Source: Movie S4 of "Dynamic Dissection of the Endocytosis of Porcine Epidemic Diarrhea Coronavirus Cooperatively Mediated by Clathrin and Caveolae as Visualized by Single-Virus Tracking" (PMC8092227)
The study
The authors label purified PEDV with a lipophilic dye, add it to living Vero CCL81 (monkey kidney) cells expressing fluorescent endocytic proteins, and follow individual virus particles.

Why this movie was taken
It follows single particles and the clathrin or caveolin-1 signal around them. Red is DiD in the viral envelope. Two separate recordings are side by side: (a, left) green is Cla-EGFP, labelling clathrin structures; (b, right) green is Cav1-mKO2, labelling caveolae, shown in false green. Virus was bound at 4°C for 30 min, then cells were imaged live at 37°C, with deconvolution and Gaussian denoising. No clock or scale bar is visible in the frames supplied; the frame interval is not stated. The file number leaves some doubt: it could be Movie S2, also two-panel, in which both panels show Cav1-mKO2.

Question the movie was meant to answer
How does each virus particle move over time, and how does the green signal at its position change?

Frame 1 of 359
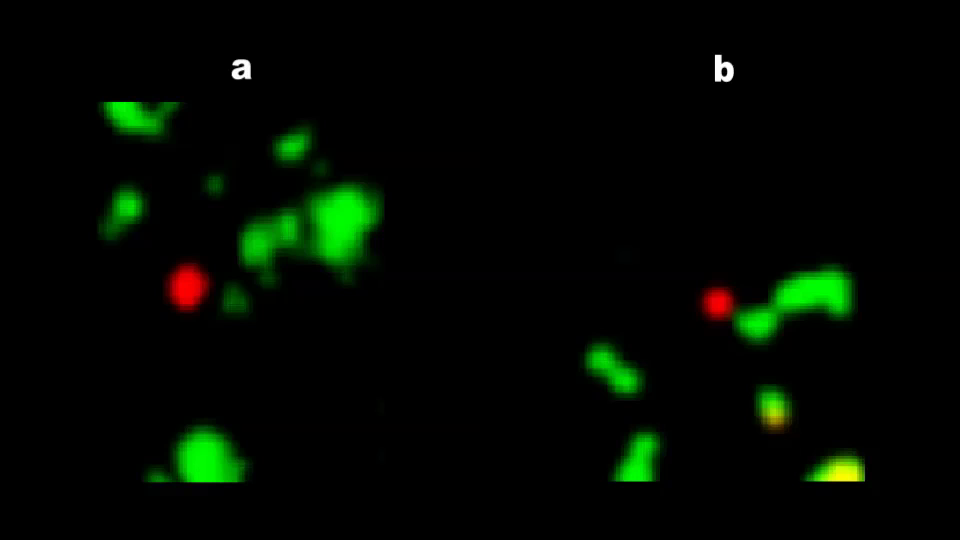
PEDV is an enveloped coronavirus that must get its genome across the host cell's membrane, and this experiment asks which endocytic machinery takes it in. Each virion carries DiD in its lipid envelope, so a DiD spot marks a particle (or a small clump), not its released genome. Clathrin normally assembles from cytosol into a coat that bends membrane into a pit, is pinched off by dynamin, and is then shed; in other cells this whole cycle takes about a minute (PMC2731173). Caveolin-1 is different: it is held in stable, cholesterol-rich caveolae, and usually stays with the membrane after scission. A virion entering by clathrin should therefore gain and then lose signal, whereas one using caveolae could keep it longer. Binding in the cold lets virions attach while blocking uptake, and warming releases them.

Here both central virions lack coat signal. In the clathrin cell, the virion lies apart from the large clathrin structures, probably clustered pits, flat coated plaques or endosomes, with only a faint patch beside it. In the caveolin-1 cell, the virion abuts a caveolin-rich chain without overlapping it. Two other caveolin-1 structures there already overlap DiD, suggesting associated virus, although blur could merge neighbours. Both tracked virions are probably still at the surface, but one frame cannot show depth.

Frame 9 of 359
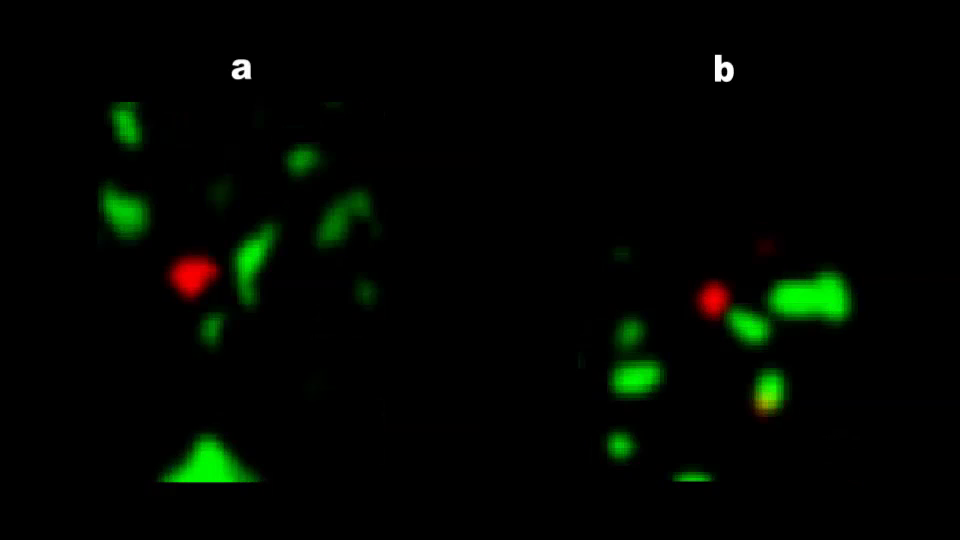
Neither tracked virion has gained a coat yet, and both have barely moved, as expected for particles still held by receptors or attachment factors at the surface, although a stationary particle inside the cell would look similar. In the clathrin cell, the surroundings change faster than the virus does. The large cluster repeatedly changes shape and ends much smaller and dimmer, while the nearest structure stretches alongside the virion without overlapping it. Coat assembly and shedding could cause this, but so could clathrin-bearing endosomes moving or leaving focus. Clathrin is therefore available nearby, but has not visibly been recruited to this particle.

In the other cell, the caveolin-1 chain beside the virion keeps its general form, consistent with stable caveolae, and their edges touch only briefly, too little to show capture. Caveolin-1 structures farther away do rearrange, so not all are fixed. One double-labelled structure keeps its DiD, suggesting a lasting association, while the other is lost at the field's edge.

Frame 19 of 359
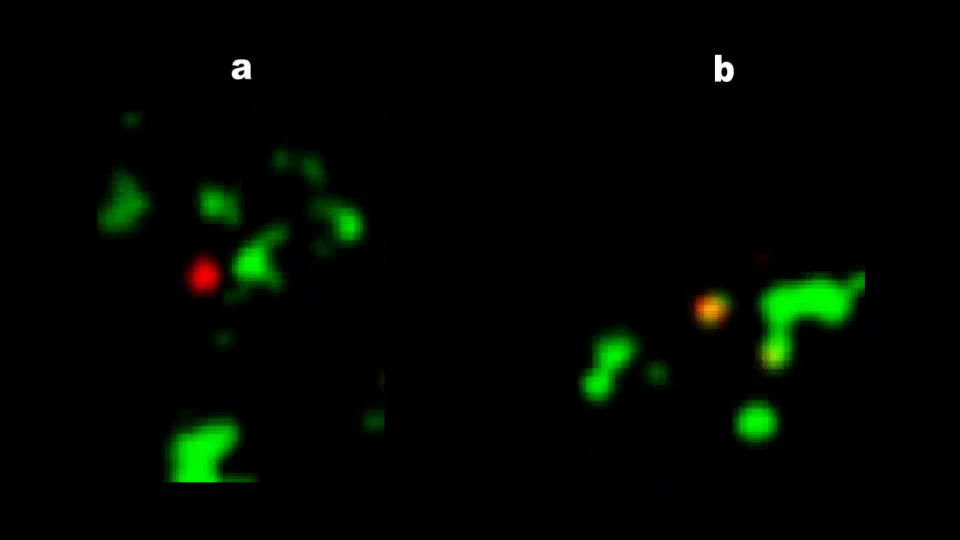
The caveolin-1 cell's virion has now acquired coat signal. It carries DiD alone at first, then caveolin-1 appears at one edge and spreads over most of the particle, while the virion stays almost in place. The signal builds in isolation: the nearest chain segment had already withdrawn or merged with the rest, leaving a clear gap, so blur from the chain is unlikely. Because caveolin-1 usually travels in preassembled membrane domains, a small caveola or vesicle probably reached the virion, perhaps from another focal plane; local clustering is also possible. Overlap alone does not prove uptake, and the association must last to mean capture.

The other DiD-bearing caveolin-1 structure parts from one neighbour and joins the chain, keeping its DiD, which suggests contact or fusion among caveolin-rich membranes.

In the clathrin cell, the adjacent structure fades and brightens again, and the virion shifts slightly toward it, but clathrin still has not visibly coated the particle.

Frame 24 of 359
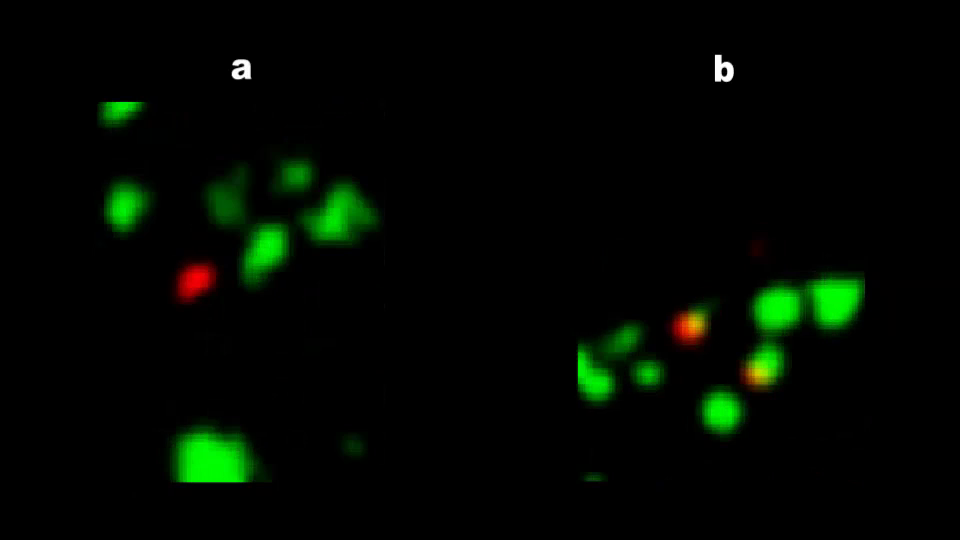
The caveolin-1 cell's virion keeps its caveolin-1 signal while starting to travel, as expected if the two are physically joined rather than passing. The signal first covers the particle almost evenly; then, as the pair moves away from the chain, caveolin-1 lies mostly on the trailing side, with a faint tail behind. This could be a virion at the edge of a caveolin-rich membrane, or the start of separation. The second DiD-bearing structure moves in a similar direction and becomes offset the same way, so a delay between recording the two channels could contribute. Neighbouring caveolin-1 structures also shift, so a moving patch of cell may be carrying them all, and uptake is not proven.

The chain meanwhile splits into rounded pieces, and the double-labelled structure all but separates from it, still holding DiD. That contact was probably brief tethering rather than full fusion.

In the clathrin cell, the virion drifts away from the nearest, reshaping clathrin structure and remains uncoated.

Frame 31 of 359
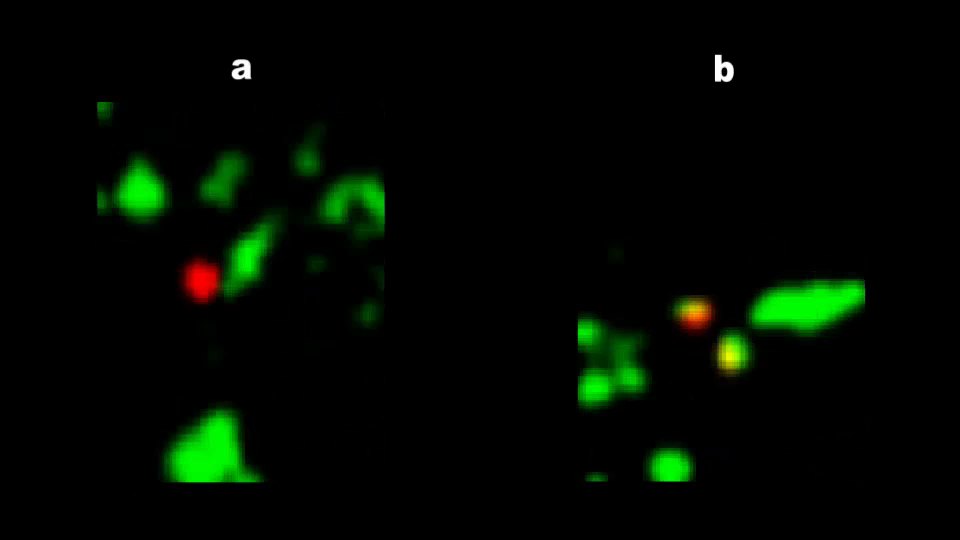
The caveolin-1 cell's virion stays joined to its caveolin-1, so the offset seen earlier was probably not the start of separation. The caveolin-1 signal first extends from one side as a short tail, rounds up against the particle, then lies on the opposite side, as if the virion and a small caveolin-rich membrane turn or shift around each other. The second double-labelled structure keeps its caveolin-1 offset the other way, so channel misalignment alone cannot explain this, though fast motion between channels might.

That second structure leaves the chain completely, rounds up with its DiD and approaches the tracked virion, while a rounded caveolin-1 neighbour travels away. These diverging paths weaken the idea of one moving patch, and suggest independent vesicle traffic. The chain's pieces re-merge, so the splitting was reversible clustering.

In the clathrin cell, the neighbouring structure thins, thickens and comes to the virion's edge. It is much longer than a single pit, probably an endosome or row of pits, and still has not coated the particle.

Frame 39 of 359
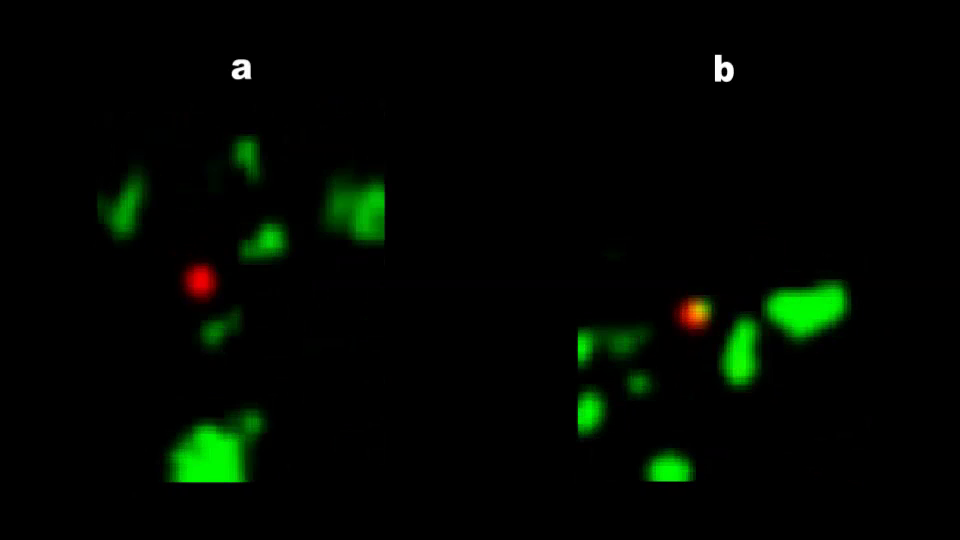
The second DiD-bearing caveolin-1 structure in the caveolin-1 cell loses its visible DiD, but only in the last image of this interval. Its DiD weakens over the images before that, while caveolin-1 stays bright. The chain meanwhile reaches toward it and retracts, and the structure ends longer, perhaps after gaining a chain fragment. A single image without DiD cannot show that the virion has left: a brief loss of focus is the simplest reading, while detachment, or viral fusion spreading the dye through a larger membrane, is possible but unproven. Uniform bleaching is unlikely, because the tracked virion keeps its DiD.

That virion barely moves, yet its caveolin-1 shifts from one side, across the particle, to the other. This fits a small caveolin-rich membrane pivoting around a tethered virion, and makes motion between channels a weaker explanation.

In the clathrin cell, the adjacent structure rounds up, thins beside the virion, then withdraws. A separate clathrin spot appears on another side, persists and dims without overlapping it, perhaps a nearby pit or endosome entering focus. The virion stays in place, uncoated.

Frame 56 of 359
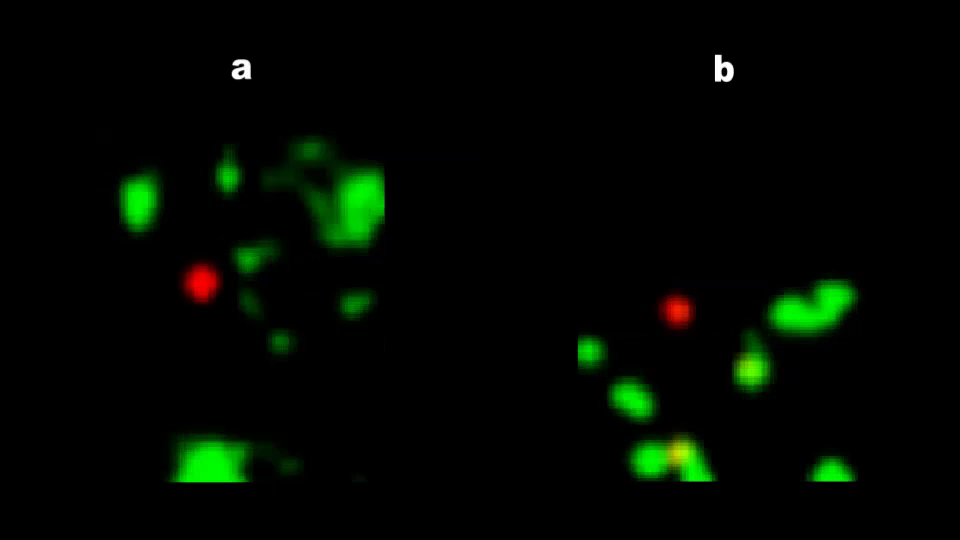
The caveolin-1 cell's virion loses its visible caveolin-1 at the end of this interval. Until then the virion nearly holds its position while caveolin-1 fluctuates over it and at its edge; then it shifts slightly and shows DiD alone. A small caveolin-rich membrane has probably separated or left focus. Because DiD remains, loss of the virion itself cannot explain this, but neighbouring caveolin-1 structures rearrange abruptly at the same moment, so a focal change or missing time is possible. The loss must persist to count as dissociation; it proves neither uptake nor release.

The second caveolin-1 structure regains DiD, so the earlier loss was temporary: the virion probably left focus, and dye spreading by fusion now looks unlikely. Another DiD-bearing particle appears between two caveolin-1 structures, perhaps entering focus or the field.

In the clathrin cell, the neighbouring structure shrinks, elongates to the virion's edge and withdraws partly. The virion stays in place, uncoated, so repeated proximity has not led to visible clathrin capture.

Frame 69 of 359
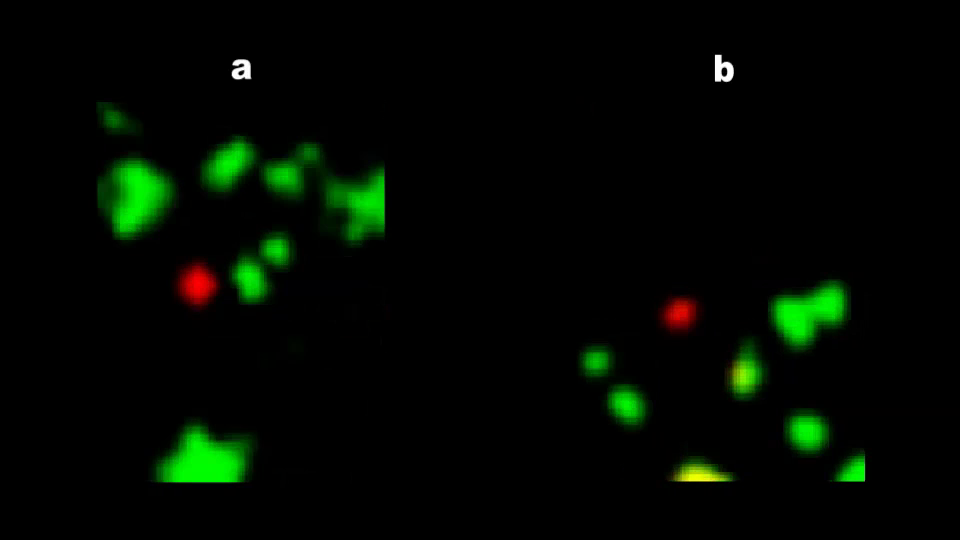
The caveolin-1 cell's virion stays without its caveolin-1 throughout this interval and hardly moves, so the loss was more than a flicker. The chain and the smaller neighbours stay visible and roughly in place, so the partner membrane has probably left the virion, although it could sit just out of focus. The virion is probably still tethered, perhaps at the surface; this encounter shows no lasting capture.

Other associations last longer here. The second caveolin-1 structure keeps DiD, weak at first, then stronger toward one edge, so virus and caveolin-rich membrane are again offset. Farther away, DiD spreads across a large caveolin-1 structure that then slides toward the field's edge, suggesting several virions or a clump in clustered membranes. A lone DiD particle appears briefly near the chain without caveolin-1, probably crossing the focal plane.

In the clathrin cell, the adjacent structure joins, fades, re-brightens beside the virion and resolves into two spots, as dynamic pits or endosomes might, yet the virion remains uncoated.

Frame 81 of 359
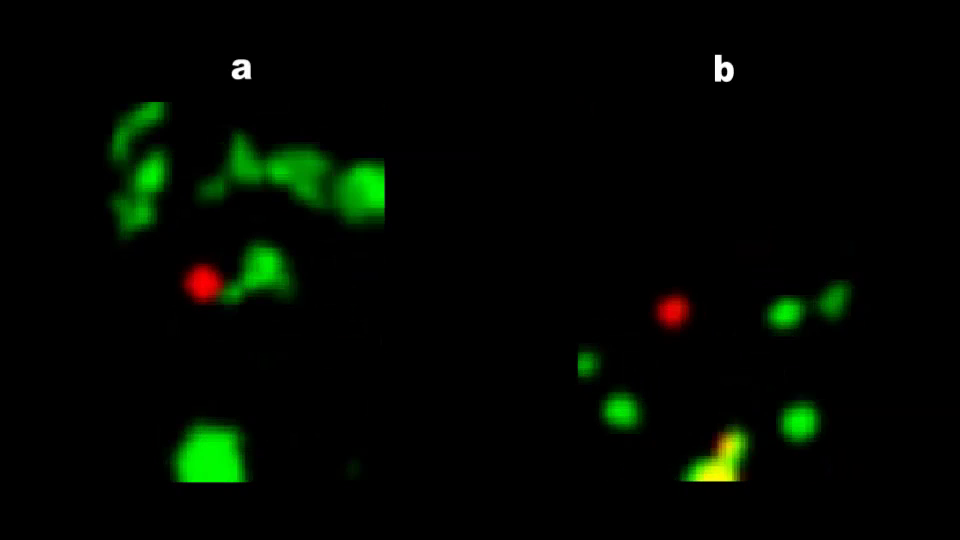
The second DiD-bearing caveolin-1 structure travels to the large double-labelled one and docks there, bringing its virus signal along. It shrinks and dims on the way, while DiD stays detectable in most frames and is strong by the time the two meet, ending as a projection with no visible gap. The steady, directed approach suggests transport of a small caveolin-rich vesicle toward a larger compartment, probably along cytoskeleton. Tethering or fusion could both produce this, and the earlier brief contact with the chain shows that joining can reverse.

The tracked virion in that cell still shows DiD alone and stays in place, strengthening the case that its caveolin-1 partner left. The chain loses material and ends as two smaller pieces; a DiD particle touches its edge twice, too briefly to show capture.

In the clathrin cell, the adjacent structure shrinks away, re-expands and sends a thin arm to the virion's edge, after a faint clathrin spot briefly touches it. The virion remains uncoated, so this is contact without visible recruitment.

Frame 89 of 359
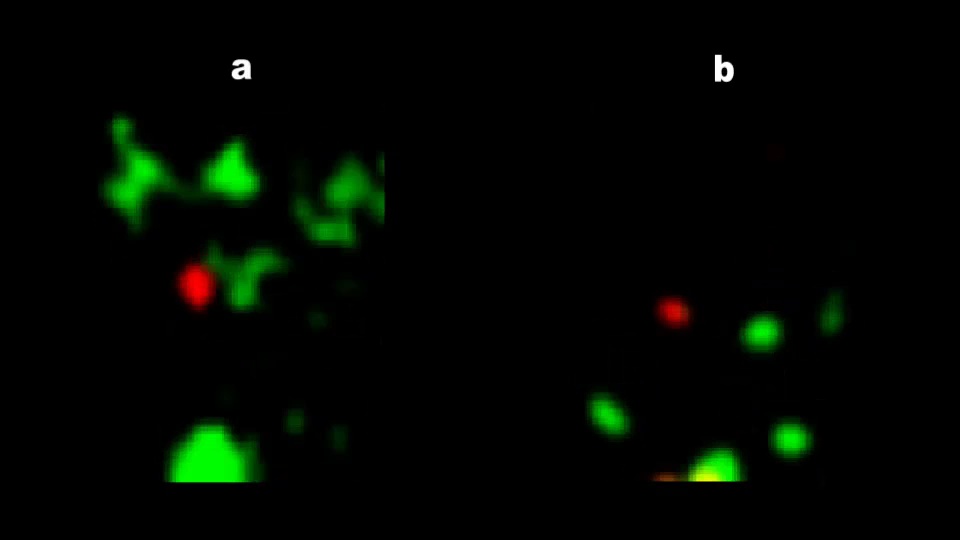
The two virus-bearing caveolin-1 structures that docked in the caveolin-1 cell now look like one body, favouring merging over brief contact. The projection is quickly absorbed into a rounded, double-labelled structure, which persists before sliding toward the field's edge. Its DiD then lies only on the side nearest that edge, leaving the rest caveolin-1 alone, so the virus probably occupies part of a larger compartment. Tight clustering below the resolution limit would look the same as fusion.

The tracked virion there dims and partly recovers in place, which suggests a small movement in depth rather than bleaching or dye loss. No caveolin-1 returns, although one chain remnant moves somewhat closer.

In the clathrin cell, the adjacent structure withdraws its arm, branches into three, then dims and touches the virion at a different point. Such branching fits a tubular endosome better than a single pit. The virion briefly elongates, perhaps from motion or closely packed particles, but stays uncoated.

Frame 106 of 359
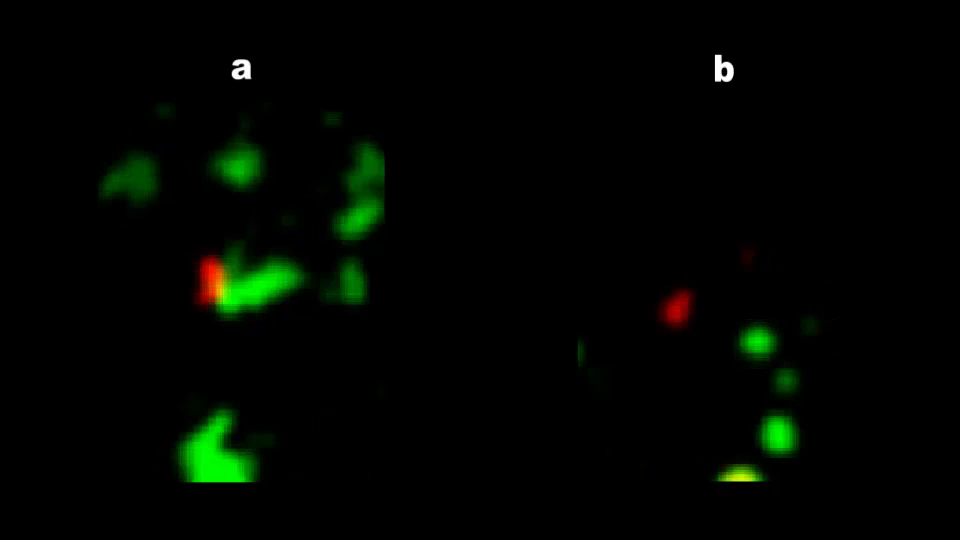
The clathrin cell's virion now overlaps clathrin at one edge, its first clear overlap after repeated contacts. The neighbouring structure first touches the virion with a faint lobe and pulls back as it brightens into a curved body. It then rounds up against the particle, spreads along its side, and finally overlaps it. Brightening in place suggests clathrin building up or membrane coming into focus. The virion drifts slightly toward the structure, and its DiD narrows along the shared edge, perhaps from tilting or partial loss of focus. A virion meeting the rim of an existing clathrin-rich membrane would look like this, more than a new coat forming around it. One overlapping image could also be blur, so capture needs persistence.

In the caveolin-1 cell, the tracked virion stays nearly in place without caveolin-1. The chain remnant farther from it fades almost to nothing, while the nearer remnant stays compact and bright, so the loss is local and not a general dimming. Another DiD particle flickers near a caveolin-1 spot without lasting association, probably moving in depth. The large double-labelled structure, mostly beyond the field's edge, still shows DiD intermittently.

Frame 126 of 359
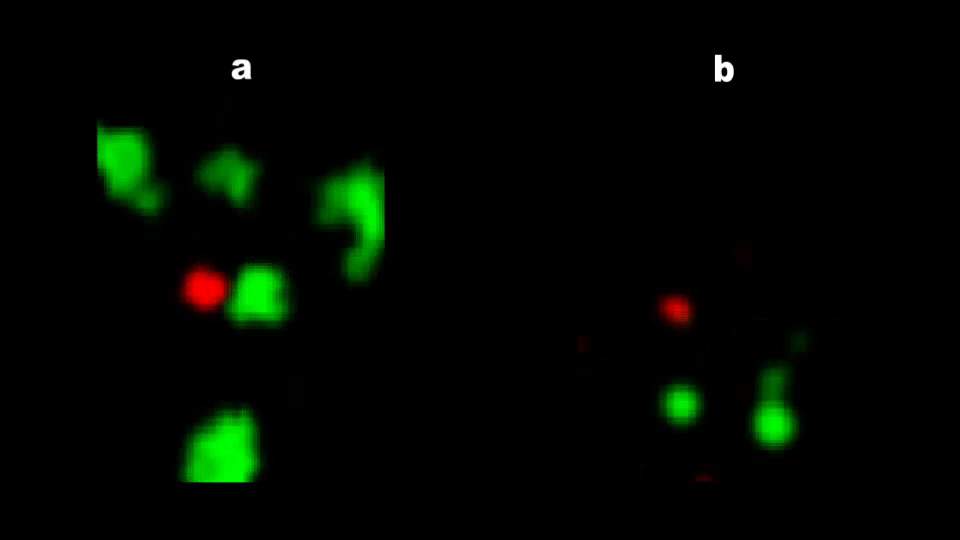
The clathrin cell's virion loses its overlap with clathrin almost at once, so that contact was not stable capture. Its DiD rounds up as the two separate, a clear gap opens, and later they approach again until their edges nearly meet. The clathrin structure stays bright while it shortens, broadens, elongates and ends as a compact block. A single pit shedding its coat would fade, so this better fits a reshaping endosome or pit cluster. The virion drifts slightly away yet remains nearby, probably still tethered and uncoated.

In the caveolin-1 cell, the bright chain remnant leaves its place and travels nearly three virion widths, passing the tracked virion without touching it. A compact body that keeps its caveolin-1 as it moves is what a mobile caveolin-rich vesicle would look like. A separate, faint caveolin-1 spot briefly touches the virion's edge and vanishes, another passing contact, while the virion hardly moves. Two other caveolin-1 structures come together, perhaps tethering. The double-labelled structure flickers at the field's edge, leaving only faint DiD; because it is cut off there, this does not show that virus and caveolin-1 separated.

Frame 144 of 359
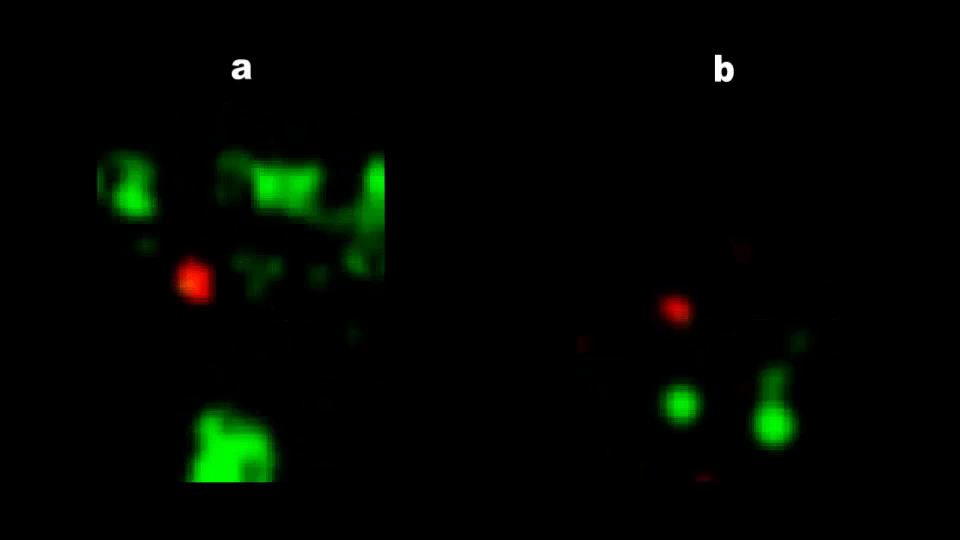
The clathrin cell's virion now carries weak clathrin signal of its own, but only in snatches. A faint patch first appears at the edge facing away from the familiar neighbour, then overlaps the DiD. It drops out completely, returns more strongly on the neighbour's side, and ends as a dim overlap within the particle. This could be early coat assembly that keeps failing, but the shifting position fits a small clathrin-bearing membrane moving around or beneath the virion equally well. The virion moves little, and its DiD first swells and then shrinks, perhaps from a change in depth, so uptake is unproven.

The neighbouring structure stretches, then quickly collapses into faint fragments. Others dim too, but they re-brighten while it stays weak, suggesting local coat loss or break-up rather than focus alone. Its fading weakens my earlier argument against coat shedding.

The caveolin-1 cell has been completely unchanged, even in its faintest spots, since just before this interval (frame 121), so that recording has ended on a held frame; its stillness says nothing about virus behaviour.

